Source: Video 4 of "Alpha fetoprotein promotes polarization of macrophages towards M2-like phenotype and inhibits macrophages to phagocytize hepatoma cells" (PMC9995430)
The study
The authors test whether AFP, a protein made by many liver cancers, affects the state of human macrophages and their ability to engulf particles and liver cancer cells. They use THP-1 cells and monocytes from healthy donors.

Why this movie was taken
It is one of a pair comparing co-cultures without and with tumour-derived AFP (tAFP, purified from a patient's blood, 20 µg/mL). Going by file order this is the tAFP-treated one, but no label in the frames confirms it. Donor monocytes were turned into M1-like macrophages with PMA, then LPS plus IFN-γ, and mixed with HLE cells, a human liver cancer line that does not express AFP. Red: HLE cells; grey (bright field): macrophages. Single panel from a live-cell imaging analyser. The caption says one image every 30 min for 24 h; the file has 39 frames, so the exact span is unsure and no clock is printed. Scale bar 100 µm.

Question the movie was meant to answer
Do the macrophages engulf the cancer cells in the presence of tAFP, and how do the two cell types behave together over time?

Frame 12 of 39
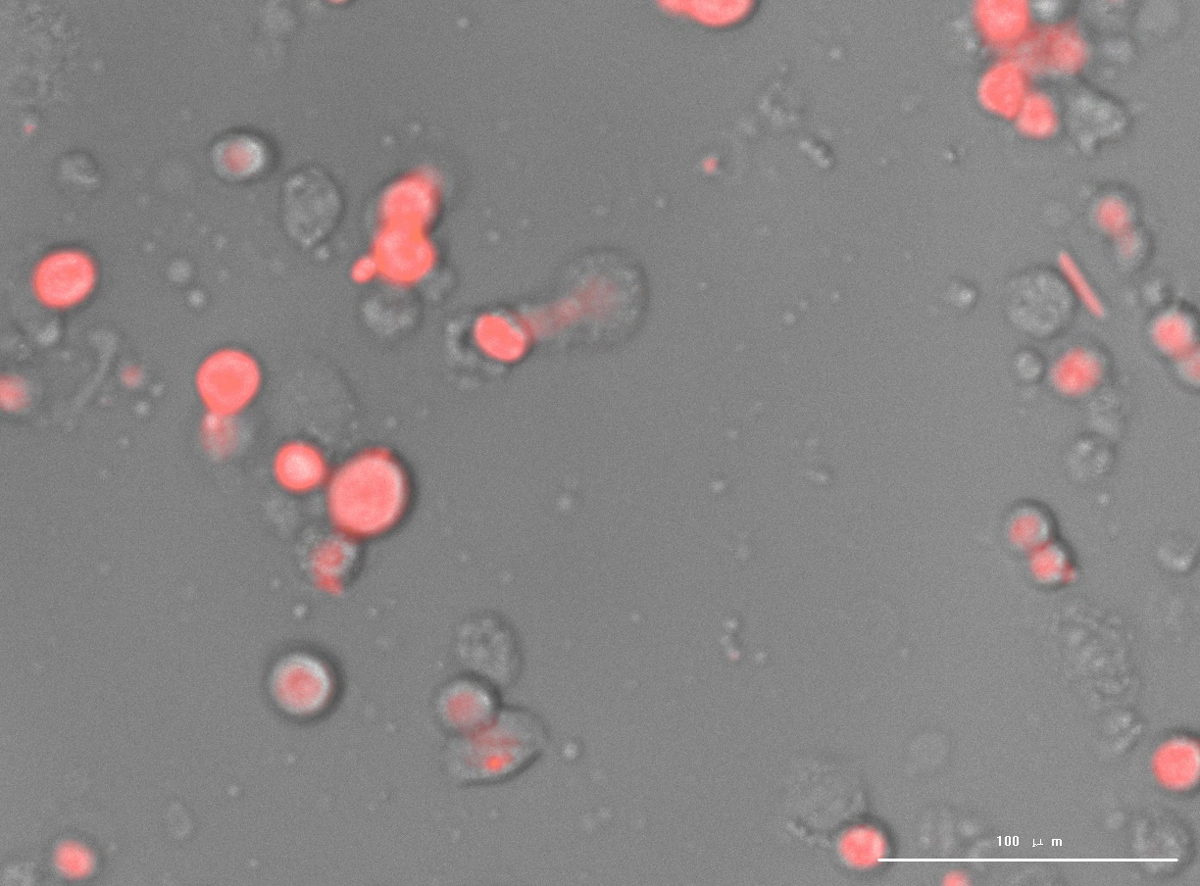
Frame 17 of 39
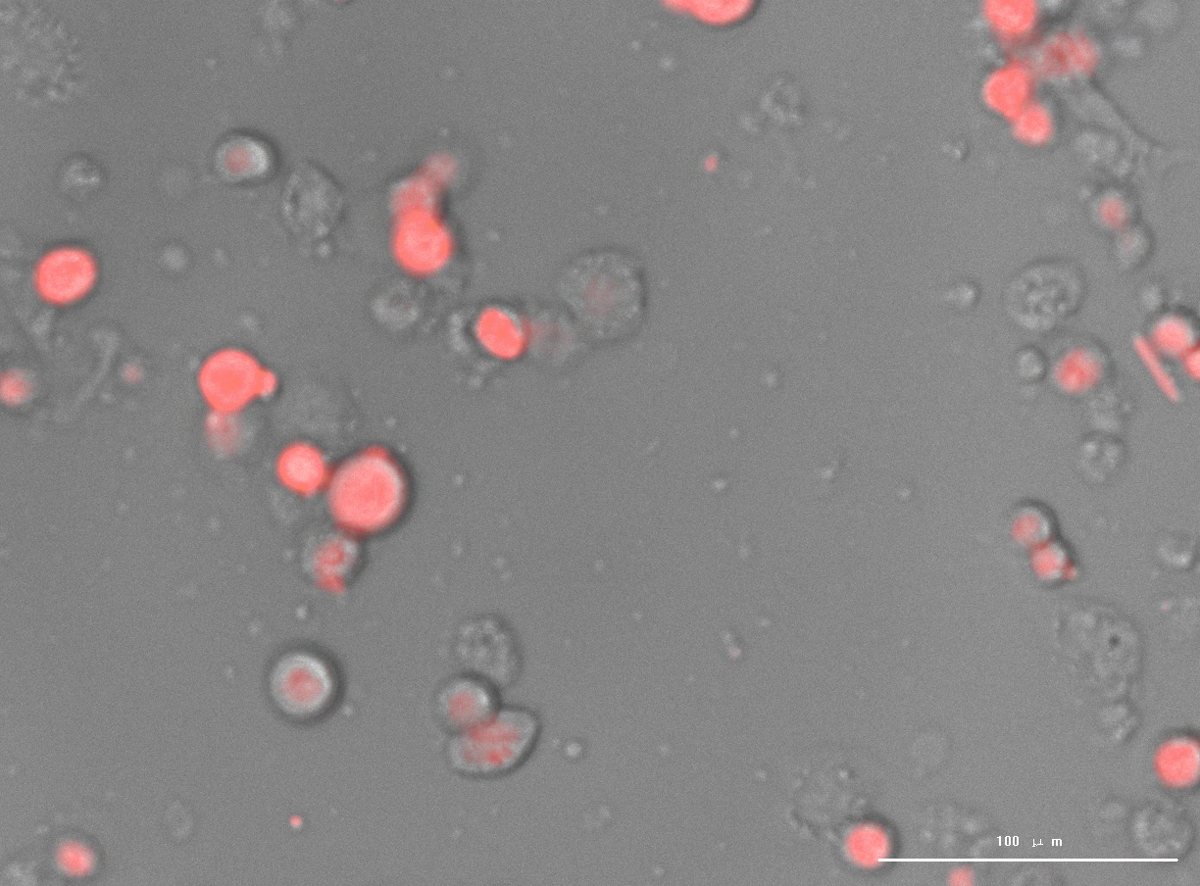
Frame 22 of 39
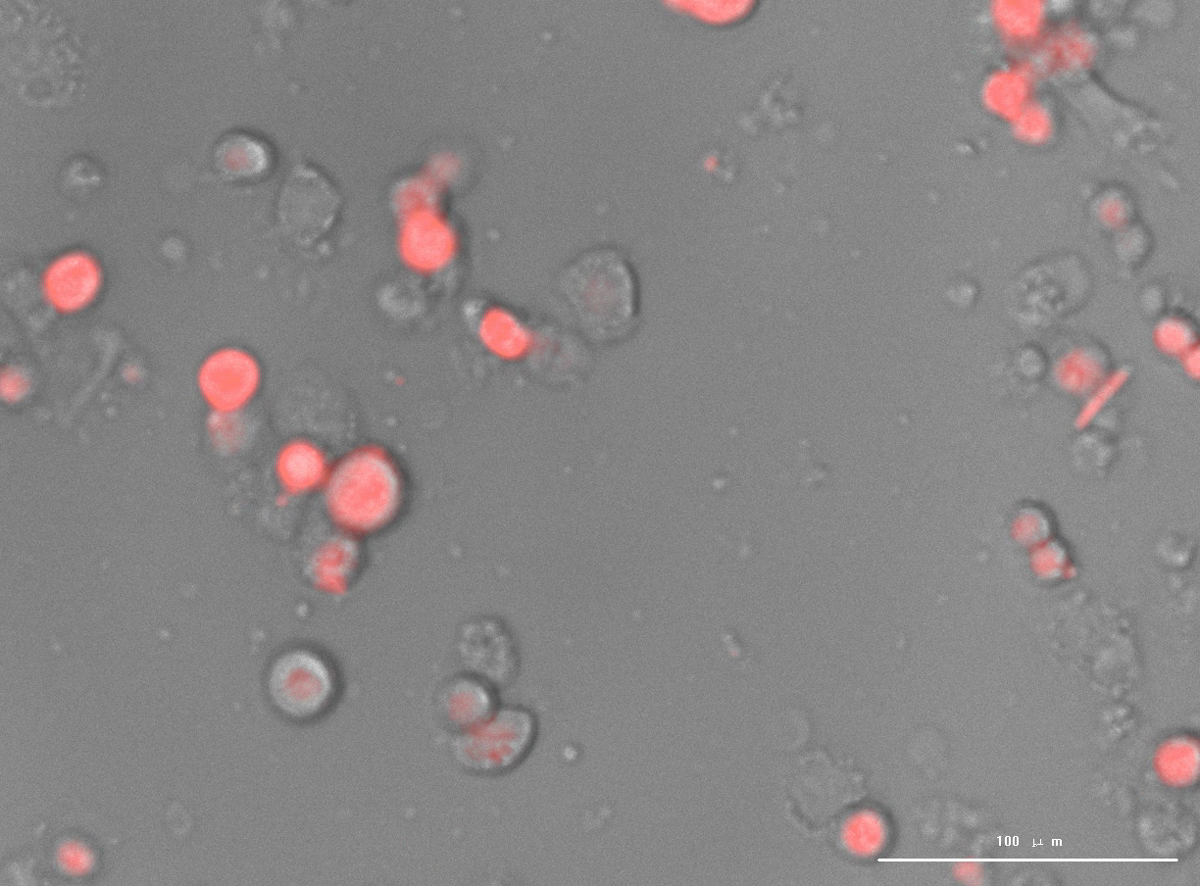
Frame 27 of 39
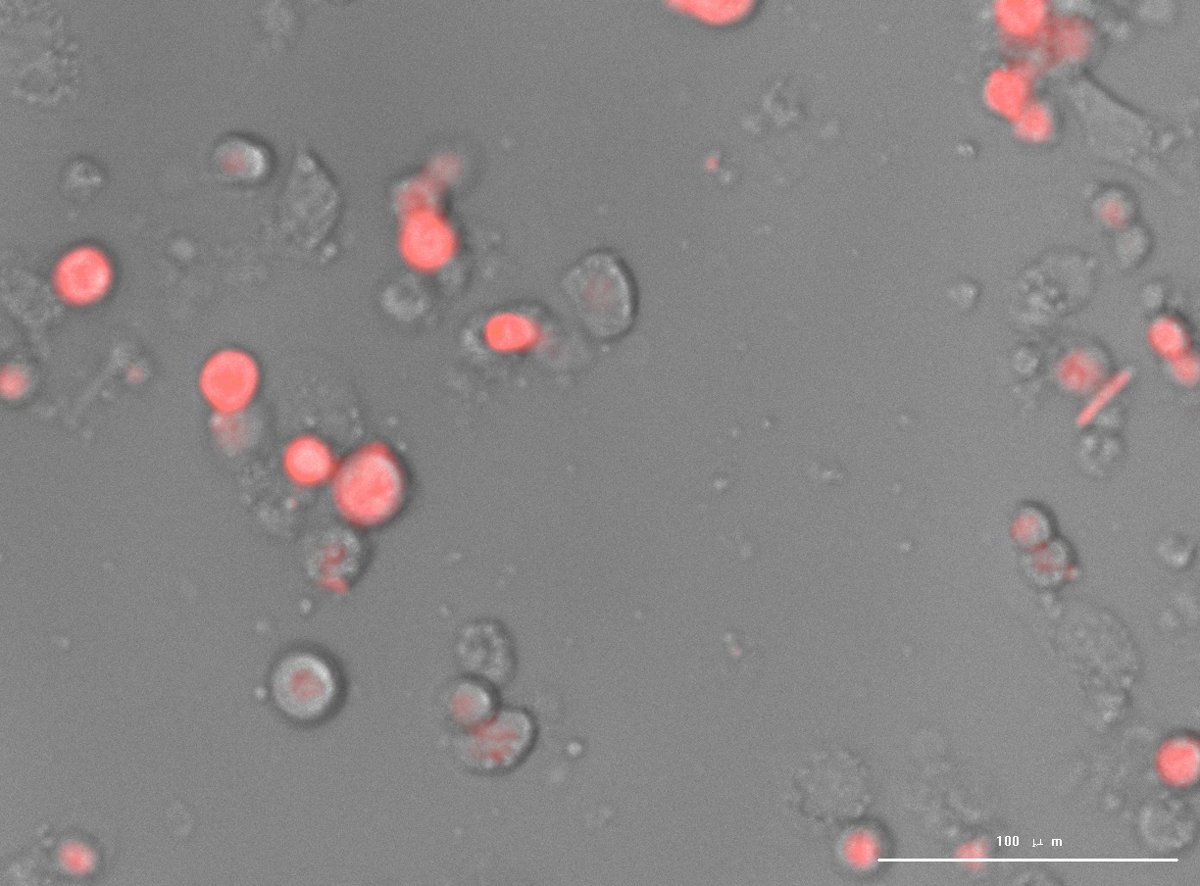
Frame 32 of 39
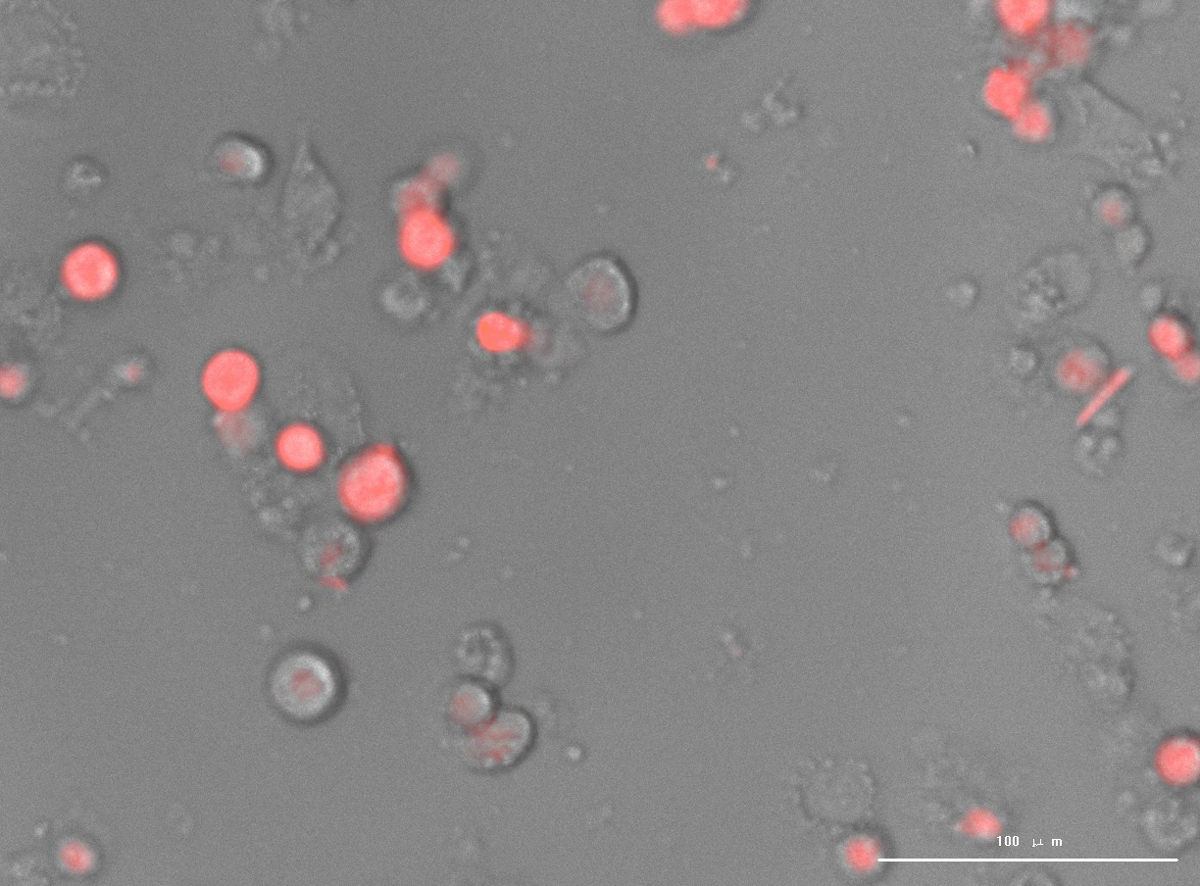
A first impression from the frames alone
A labelled bud is drawn onto a thread over a spreading macrophage-like cell, then separates and disappears while the donor HLE cell survives. Seen: a slight bump is present by about frames 16-17, is a clear bud at frame 20, sits on a thin neck at frames 21-25, is separate by about 27-28 and is not visible by about 30. Granular cytoplasm below becomes conspicuous from about frame 21. The HLE cell keeps its bright label and round body. Inference: this is one of the movie's clearest sequences compatible with trogocytosis. The bump seems to precede the visible spreading, so the HLE cell may have blebbed first and a neighbour then captured the bleb. That would be bleb scavenging, not an active bite. A bleb that simply shed and leaked would look similar.

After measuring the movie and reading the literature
Cancer cell bead loses its dye beside macrophage
In one event, a small dyed bead linked to a liver cancer cell by a thread came free beside a spreading, probably macrophage, cell and lost its dye while the cancer cell kept its own; the movie cannot show whether the bead was bitten off, shed or drifted in, or whether it was eaten or simply leaked.

What is needed to decide this case is missing: no HLE-only well, no macrophage dye, no depth, no viability dye, and an interval nominally of 30 min. What follows is one event.

At frame 20 a small bright HLE cell bears a red bud 12 px (about 4 um) long on its lower edge, over a pale, thinly spread cell. At 21-25 a smaller, dimmer bead lies there on a red link. The link thins at 26-27 and the bead is alone and nearly colourless at 28. The HLE cell stays round and bright.

The first reading needs correcting. The bump at 16-17 is small and gone by 18-19, so it is no clear precursor. More than half of the bud's red is lost between 20 and 21, and the bead lies elsewhere, so bud and bead are not plainly one object. The pale cell becomes granular with the bud, not after it. The bead's dye goes while its refractile body remains at 24-28; a later colourless granule may or may not be the same body.

The first question is where the bud came from. The link favours the donor. But free HLE fragments drift through this field, one bud-like lump sits on the next cell at 15-17 and then is gone, and a particle is seen near the cluster at 18-19 before the bud appears. The bud's red is within the range of free fragments, and no loss from the donor was detected, though its near-ceiling display makes that weak. I give donor bleb 60%, docking 30%, active bite 10%. The bud is fullest when first seen and larger than the roughly 1 um bites in PMC12716991.

The second question is where the dye went. Three selected specks keep 85-94% of their red while the bead keeps 20%, so bleaching is not the cause. Against uptake, the HLE-like object just below loses most of its red in the same frames (35.6 to 12.8), and small red objects fade or leave in all four movies. While the bead was red the donor moved only about 4 px, so there is little proof that the pale cell held it. Leakage (50%) is at least as likely as uptake (40%).

Video 3 has one partial likeness, a bead that separates and fades slowly with no visible thread. Videos 1-2 were not examined for the sequence. This says nothing firm about tAFP.

Fig. 7D shows this field, and the passages I read and searched do not discuss buds. The possible processes are known. The event is real but ambiguous and of low interest.

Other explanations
1. ORIGIN, drifting fragment docked on the cell: about 30%. FOR: a fragment leaves the upper pair at 13-14; a bud-like lump projects 12-17 px from the neighbouring HLE cell at 15-17 and is gone at 18; a red particle is seen at frames 17, 18 and 19 and not there at 20, when the bud appears. Added red of the bud (20,901) lies within the range of five free-fragment measurements (5,553-36,221), and donor red does not fall. AGAINST: the jump from the last particle position is about 145 px; that particle at 19 sums only 5,553 (16,279 at 18, so focus changes it); the link at 21-27 looks continuous with the donor.

2. ORIGIN, active bite (trogocytosis): about 10%. FOR: thread, coincident texture rise. AGAINST: the bud is fullest when first seen; no cup seen; 3-4 um is large beside the about 1 um bites in PMC12716991.

3. FATE, leakage of a permeable bleb without uptake: about 50%, as likely as uptake or more so. FOR: simultaneous red loss in the HLE-like object below, fading elsewhere, refractile body persists. AGAINST: the Video 3 bead, in other surroundings, fades much more slowly.

4. Field-wide bleaching, drift, repeated frames: under 3%. Local focus change may add to the losses at 26, where the object below also became slightly sharper.

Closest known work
PMC12716991 (opened in passages) is the nearest: macrophages take about 1 um bites from antibody-opsonized targets, and low cortical tension favours it. Same: a small piece leaves a target that stays in place. Differs: opsonized leukaemia and lymphoma lines, confocal imaging, uptake measured. Left as new here: only one unresolved example with HLE cells and donor macrophages, in which uptake is not shown.

Abstracts only, not opened: PMC9947010 (calreticulin in apoptotic blebs and macrophage recognition); PMC8161413 and PMC8850298 (trogocytosis reviews); PMC6695441 (phagocytosis by normal tissue cells, so the receiver need not be a macrophage); PMC5133614 (vesicles released by blebbing reach keratinocytes). My 7 searches cover titles and abstracts of open papers only, so absence of an exact match means little.

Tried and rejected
Threshold segmentation of the donor failed because the neighbour touches it; replaced by a circle fit. Summed red in a check is contaminated by the neighbour (about 10,000-22,000 at 11-19 with no bud) and was replaced by a before/after subtraction. Free-fragment measurement in a check did not run because the script stopped at Video 3 frame 27; it was run in a check (one position, frame 16, missed its fragment and is excluded). The claim that dye loss was unique to this bead was dropped: the object below also loses red, and small red objects fade or leave in all four movies. The claim that the behaviour is independent of tAFP was dropped: one event against one partial likeness cannot decide it. The order 'bump, then spreading' was rejected. Object-windows in a check are not independent and mix fading with drifting off, so treatments were not compared.

